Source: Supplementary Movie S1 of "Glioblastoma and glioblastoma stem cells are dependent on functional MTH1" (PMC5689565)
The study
The authors test whether human glioblastoma cells depend on MTH1, an enzyme that degrades oxidised nucleotides. They use small-molecule MTH1 inhibitors (TH588 and TH1579) and siRNA on cultured cells, and inhibitors on tumour cells transplanted into zebrafish embryos.

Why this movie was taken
It follows a transplanted tumour in a living embryo in real time. Cells of the human glioblastoma line U343-MGA, labelled with GFP, were transplanted into the embryonic zebrafish brain, and the embryo was exposed to 50 µM TH1579. The embryo was held in low-melt agarose with anaesthetic. The single panel should show GFP in grey, so bright objects are the transplanted human cells; fish tissue is not labelled. Each frame is a maximum-intensity projection of a light-sheet z-stack (20X objective, 2 µm z-interval), drift-corrected by rigid-body registration. Stacks were taken every 15 min; the printed clock (h:min) runs from 00:00 to 47:30. No scale bar is visible in the frames supplied. An untreated tumour was also measured in the study but is not in this movie.

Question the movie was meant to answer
How do the transplanted cells and the tumour as a whole behave over about two days of exposure to the MTH1 inhibitor?

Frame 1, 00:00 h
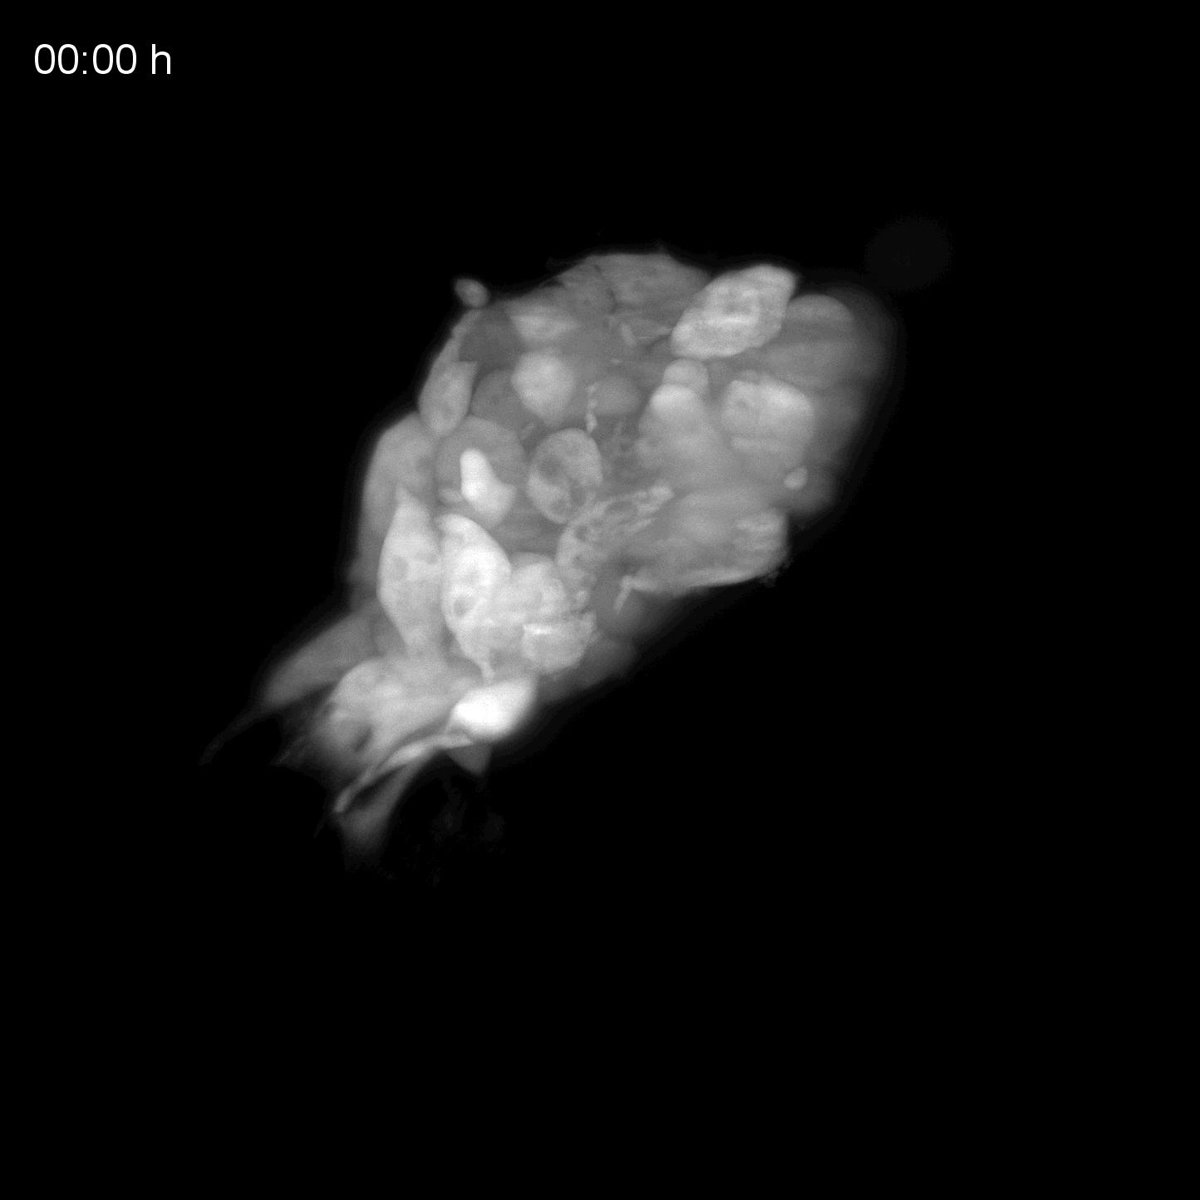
The human U343-MGA glioblastoma cells form a compact, living graft in the embryonic fish brain, where unlabelled host tissue fills the dark surroundings and presumably supplies nutrients and attachment. Cytoplasmic GFP is retained only while a membrane is intact, so the many smooth, evenly filled cell bodies argue that most of the tumour is viable at the start. The cells pack closely against one another, some spindle-shaped and some rounded. At one end, several stretch into tapering processes beyond the mass, probably gripping or probing host tissue, as infiltrating glioma cells do. Brightness differs between neighbours, most likely through unequal GFP expression and overlap in the projection. Small dark spots inside several cells could be vacuoles or other GFP-excluding compartments, and the few small bright bodies could be fragments or thin processes; neither establishes damage.

In proliferating cells, MTH1 hydrolyses oxidised nucleotides such as 8-oxo-dGTP before polymerases can build them into DNA. TH1579 should block this clean-up, allowing DNA damage to build up over rounds of replication; other work also reports that it disturbs mitotic microtubules and arrests cells in mitosis. The movie therefore tests whether cells keep dividing and moving, or round up, fragment and shrink the tumour. This frame is the baseline and cannot itself show a drug effect.

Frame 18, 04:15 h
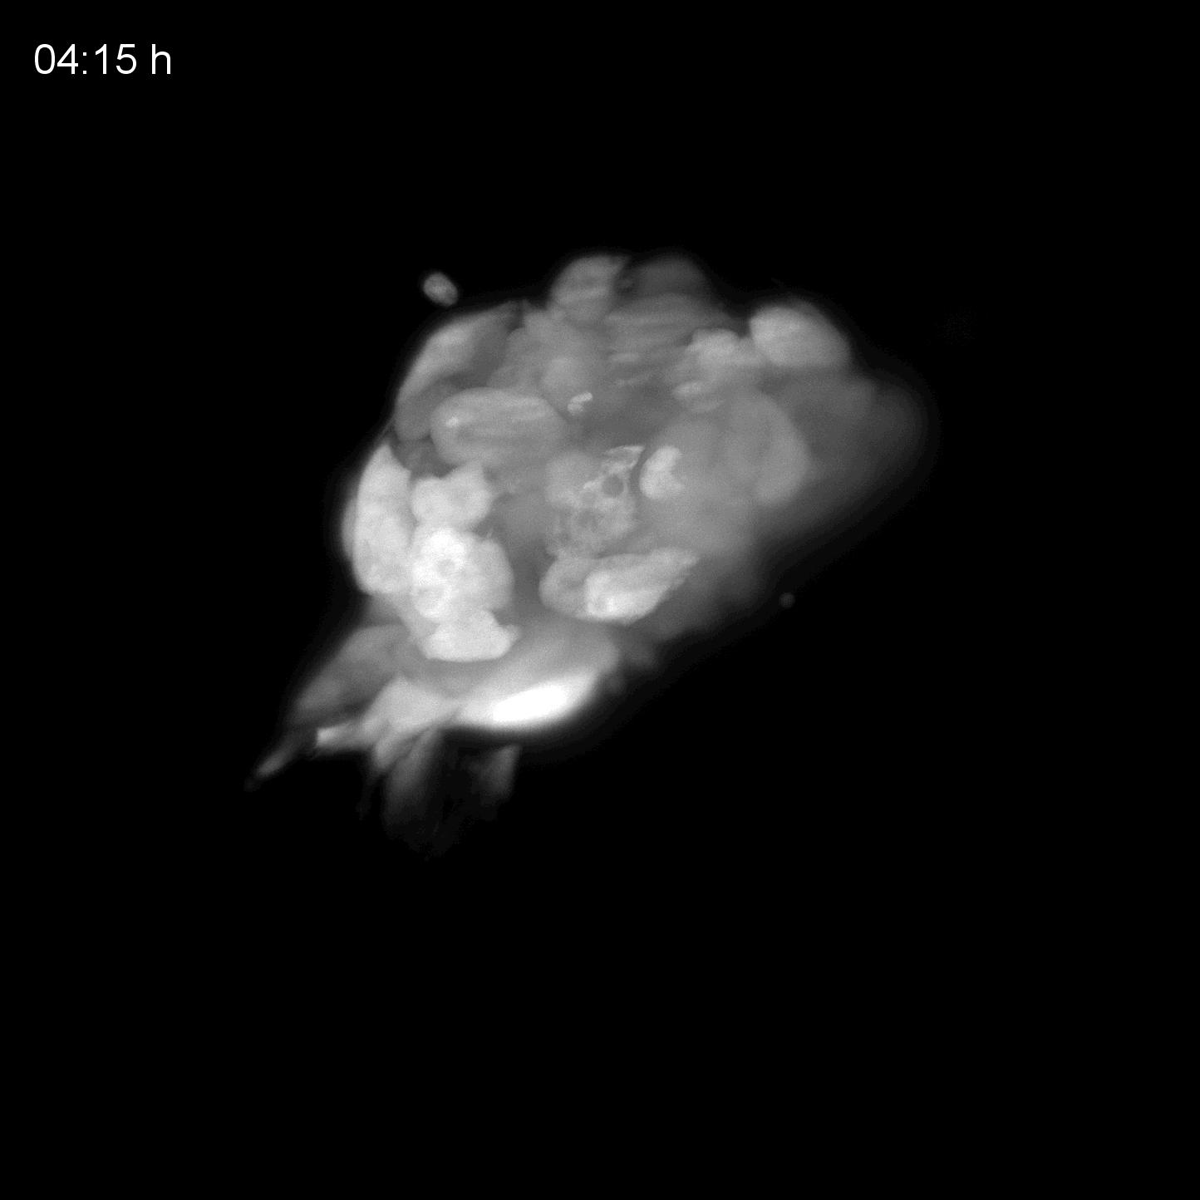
Within the first hours one glioblastoma cell divides while others break down. Near the upper margin, away from the tapering end, an elongated, smooth cell draws into a sphere from 00:45 to 01:15, and at 01:30 two smooth, equally bright cells of about half its size sit side by side; they then spread apart. This is mitotic rounding followed by cytokinesis, so at least this cell could still complete mitosis soon after imaging began.

Near the centre, a mottled, rounded cell swells slightly by 00:45, turns granular and ragged by 01:30 to 02:00, and is reduced to scattered bits by 02:15 to 02:30. The lacy, hole-riddled material that remains there at 04:15 is a neighbouring vacuolated cell, already present at the start. Higher up, a slender body gives way to bright specks from 02:15 and compact beads by 03:30, gone from that site by 04:15. Both sequences resemble apoptotic fragmentation, the pieces then dispersed or engulfed.

Most neighbours stay smooth and keep moving; one bright cell stretches along the lower margin. MTH1 inhibition or mitotic disruption may contribute to the deaths, but early onset and no untreated comparison leave graft stress or background death possible. The tumour has not clearly shrunk.

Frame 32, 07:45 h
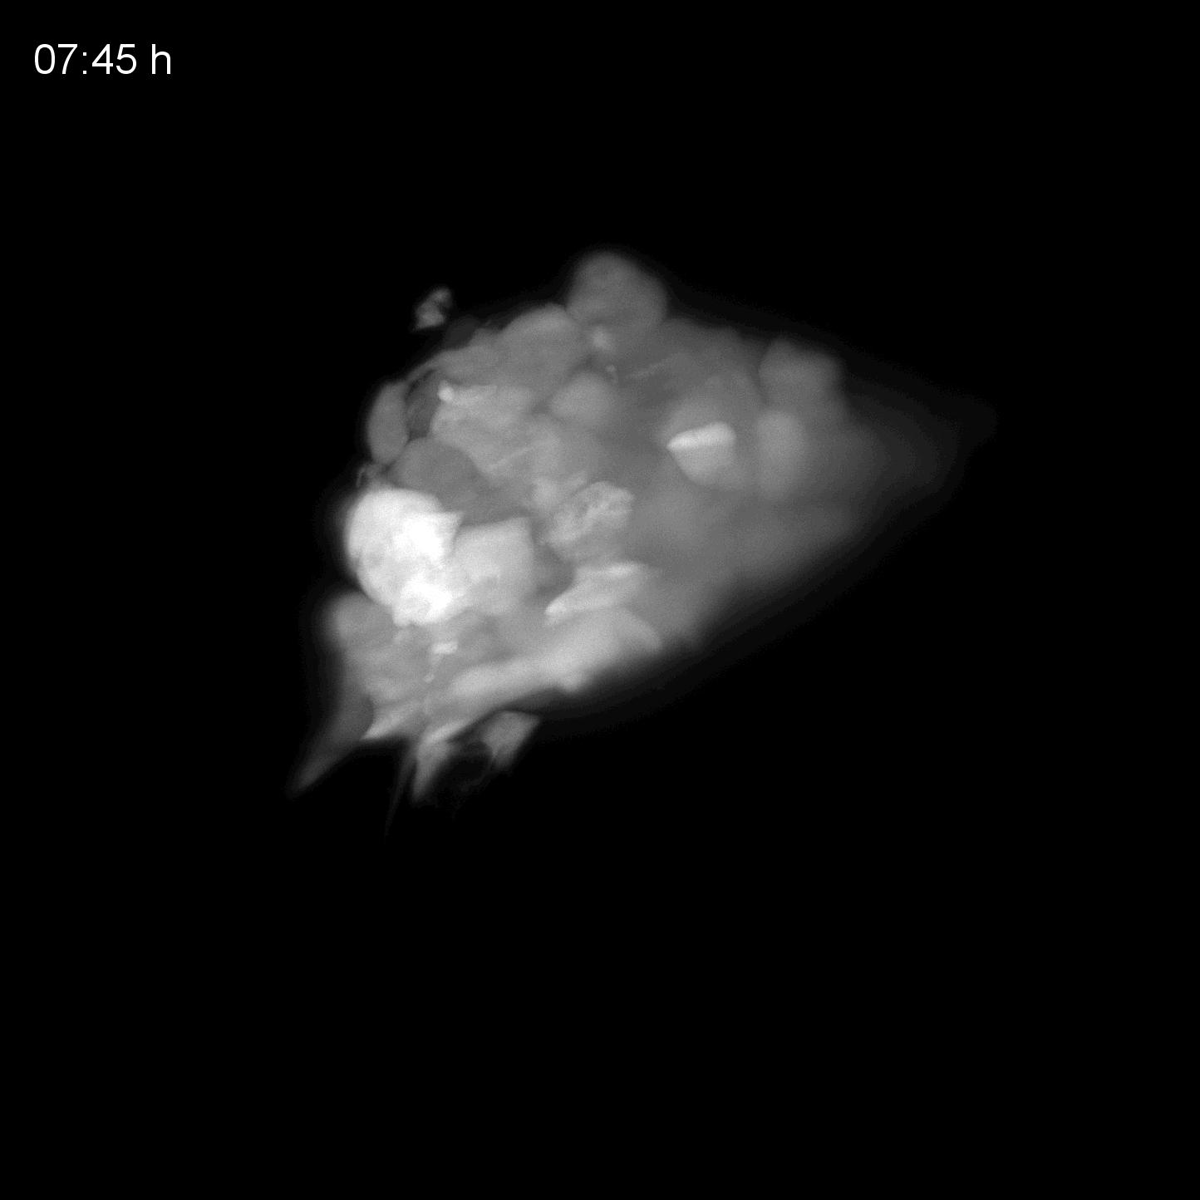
The tumour is mainly rearranging, with most cells still intact and motile. On the side where GFP is strongest, initially separate elongated and lobed cells draw together into a compact cluster by 07:45. One of them puts out a thin process at 04:45 that is gone by 05:30, and this quick turnover suggests active actin-driven protrusion. The strongly labelled lower-margin cell loses its prominence as cells there become a longer, flatter band, probably by spreading or overlapping differently. Tapering processes still reach beyond the mass.

The vacuolated central cell holds together for hours, showing clear round vacuoles at 05:15 to 05:30 and then narrowing into a mottled body. It is probably a stressed but intact cell, though its fate is unresolved. Outside the tumour, a small detached body is joined by a short row of specks, then becomes lobed and ragged, consistent with shed fragments.

I see no further convincing division, no widespread death and no clear shrinkage, so no tumour-wide drug response is evident yet.

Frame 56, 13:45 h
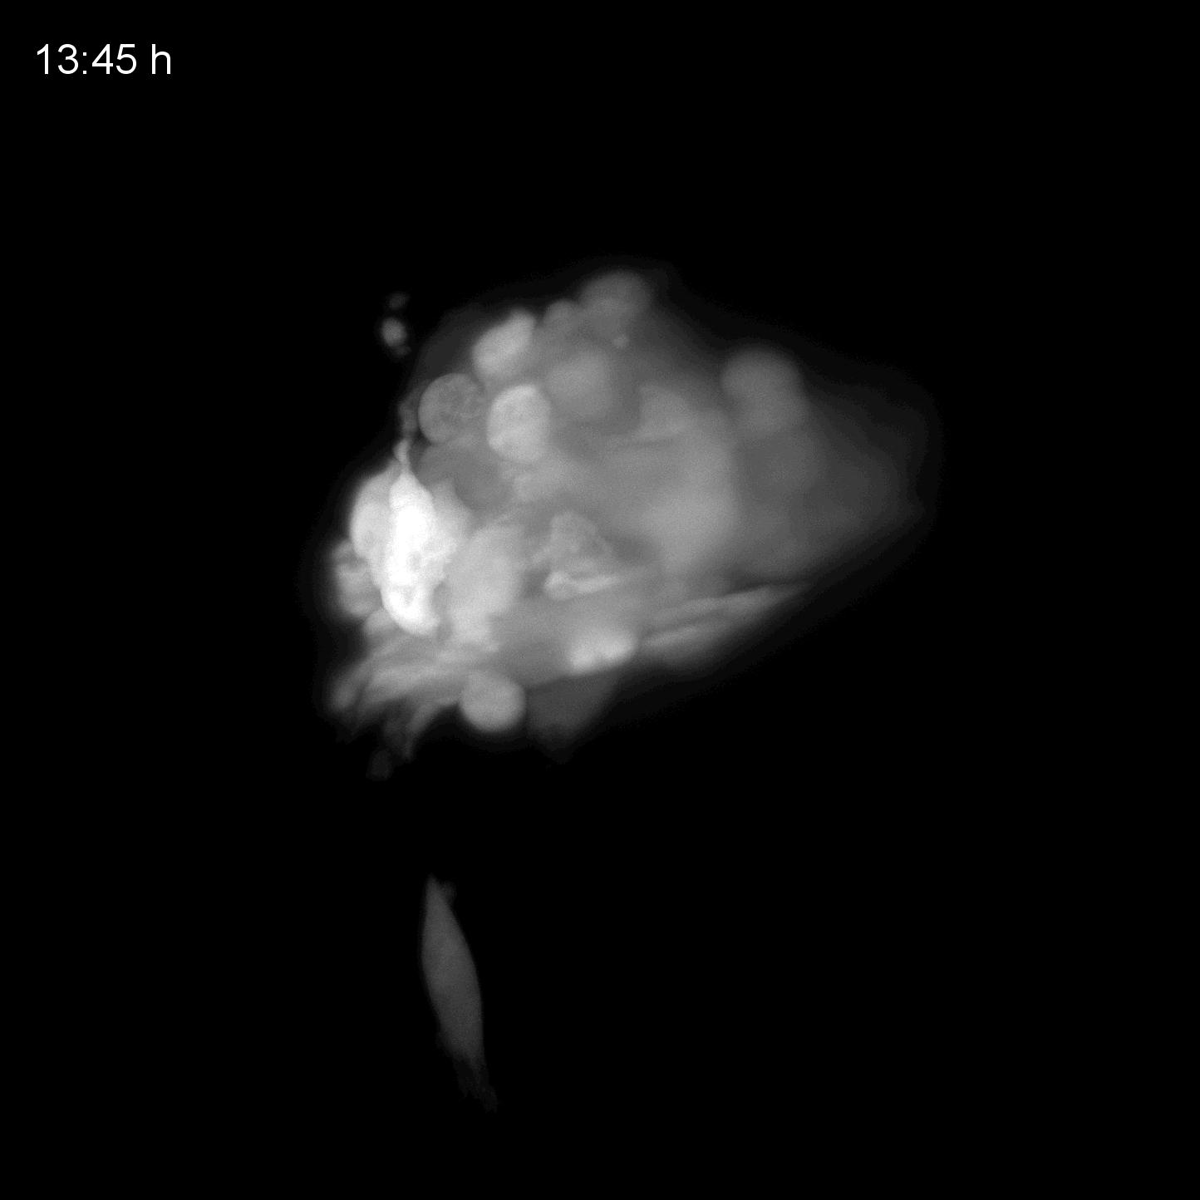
A glioblastoma cell leaves the tumour, while another inside it dies. At the tapering end, a cell pushes out by 11:45, stretches into a long body with a splayed outer tip by 12:45, and is a free, smooth spindle by 13:45. Its tip advances more than half a cell length in the last hour, so this is probably active invasion: the front grips host tissue while contraction pulls the rear free. The inhibitor has not abolished motility.

Near the upper margin, at the arrowed site, a broad cell gains bright beads from 08:45, breaks into a blebbed cluster by 10:45, and is mostly gone by 11:45, as in apoptosis followed by dispersal or engulfment. A rounded, mottled cell occupies that area from about 12:15, its origin unclear.

Several cells are now round, including one at the lower margin that was oval an hour earlier. Mitotic arrest could explain this, but so could detachment or stress; without a DNA marker I cannot tell. The vacuolated central cell persists as a smaller, mottled body.

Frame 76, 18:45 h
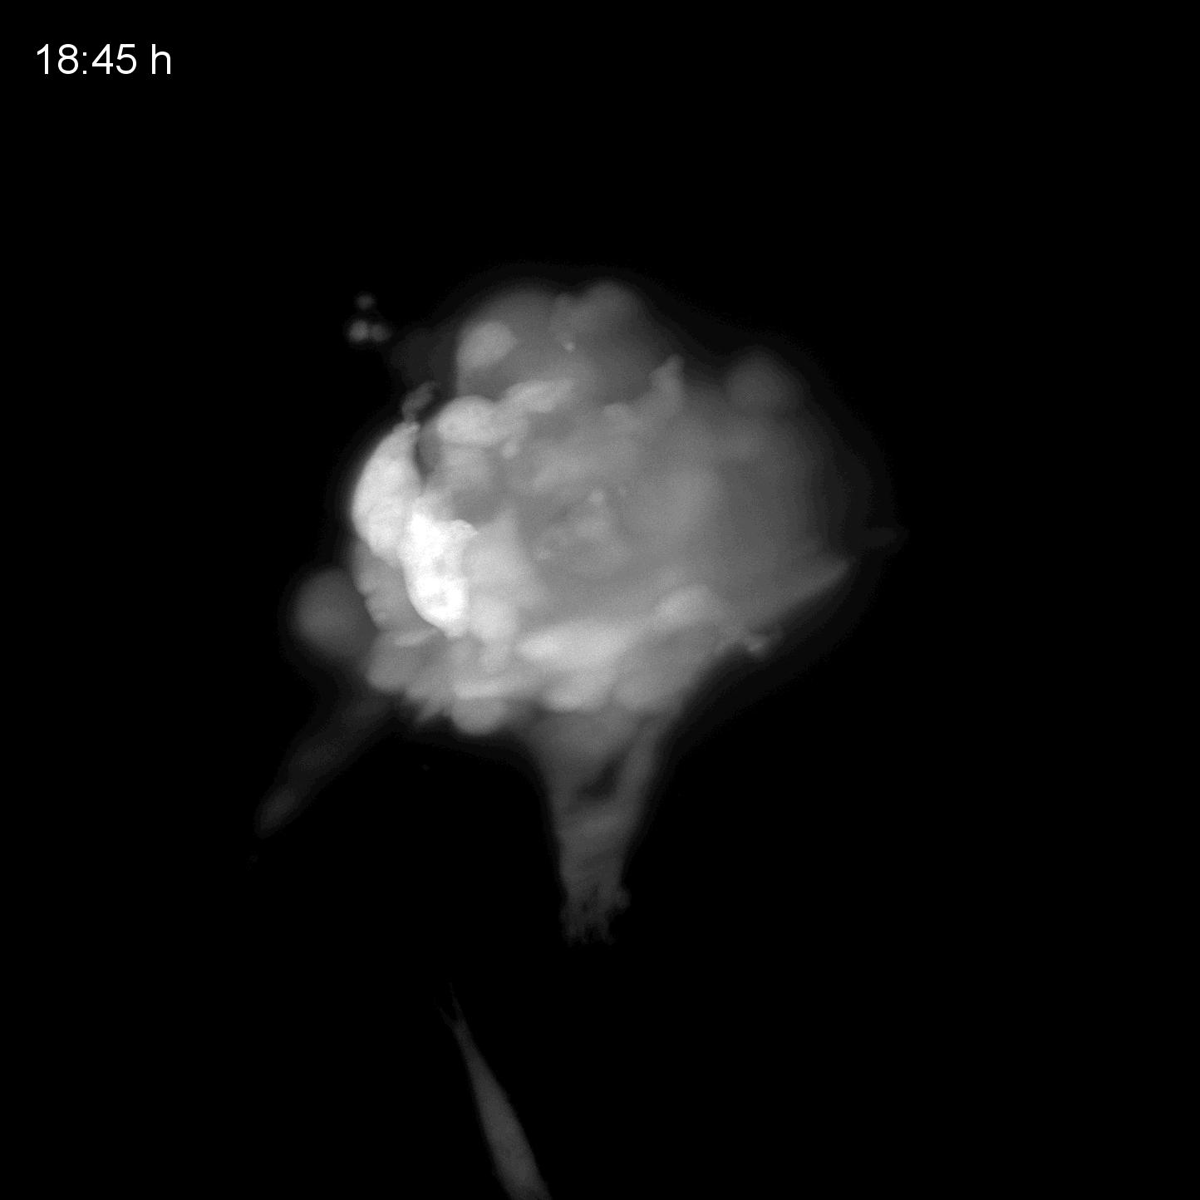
The tumour is now invading along several fronts. The escaped cell moves on in stops and starts: it bunches into a pear shape with thin leading processes at 14:30, lingers as a short spindle, then lengthens until its front passes out of the field, trailing a forked tail. This fits cycles of gripping ahead and contracting behind. From the lower margin, a protrusion repeatedly extends and shortens between 14:30 and 17:30, as if testing its grip, then becomes a broad column with a frayed, probably adhesive tip. Its two strands at 18:45 suggest several cells advancing together. A second, fainter process appears on the neighbouring side from 18:15. Fifty micromolar TH1579 has clearly not stopped migration.

The lower-margin cell stays a smooth sphere for about four hours, from 13:45 to 17:45, and is then partly covered by other cells without visible division. Such prolonged rounding would fit mitotic delay; TH588, a related inhibitor, holds other cancer cells in metaphase (PMC6789014), but this is unproven here. Another cell bulges from the flank from 15:30 and is spherical by 18:45. The upper bright cell goes from round to lobed to stretched, so rounding there is reversible. The vacuolated central cell fades to faint remnants by 18:45, which probably means it died, although overlying cells could hide it. The main mass has not clearly shrunk.

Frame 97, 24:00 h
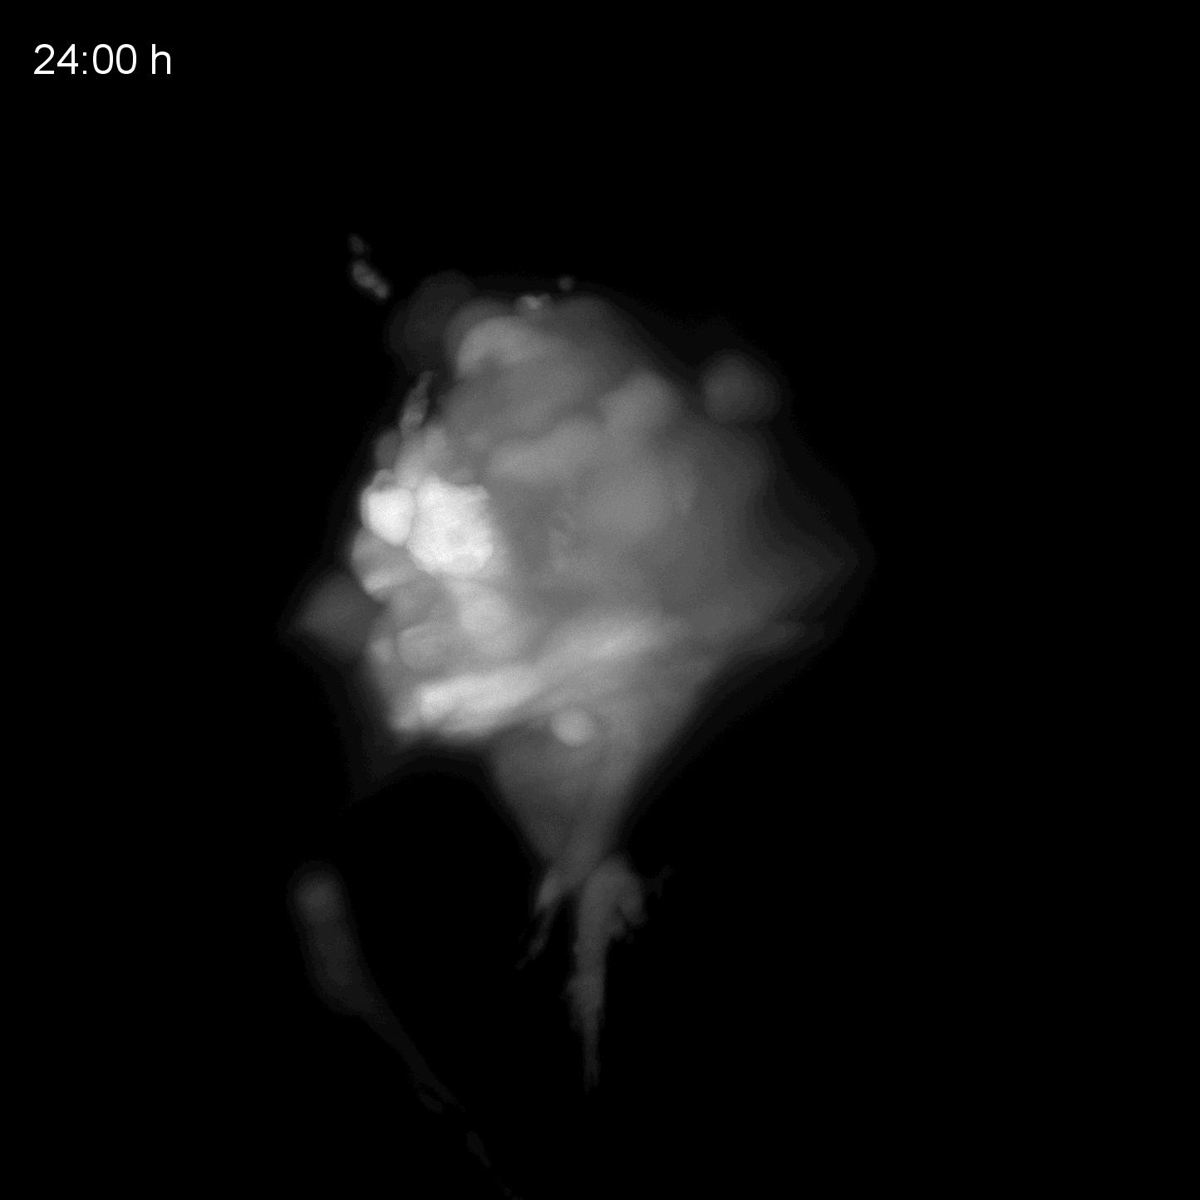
Invasion is escalating: a second glioblastoma cell breaks away, and others push out from the lower margin. The faint process noted at 18:45 proves to belong to a migrating cell. It thins its link to the tumour by 19:30, is free by 20:30, then extends a long leading process and draws its body after it into a spindle by 22:15. From 23:00 its rear end lengthens again, and by 24:00 its body lies nearer the tumour with a thin process still pointing outward. Only one cell is on this route throughout, so it has probably re-extended backwards, helped perhaps by a shift of the embryo at 23:45, rather than being joined by a follower. The first escapee's tail stays in view until 23:30.

The lower column retracts and broadens by 21:30, then advances further, splitting into ragged processes. Cells at its base lengthen into aligned strands, probably under traction or while moving toward the exit.

Meanwhile the crescent-shaped bright cell shortens and rounds by 23:00; arrest, detachment and ordinary shape change all remain possible. The spherical flank cell regains a pointed edge by 23:45 to 24:00, so its long rounding was reversible. The lacy central remnants persist to 21:30, then nearly vanish, strengthening the case for death. I see no clear division or collapse of the main mass.

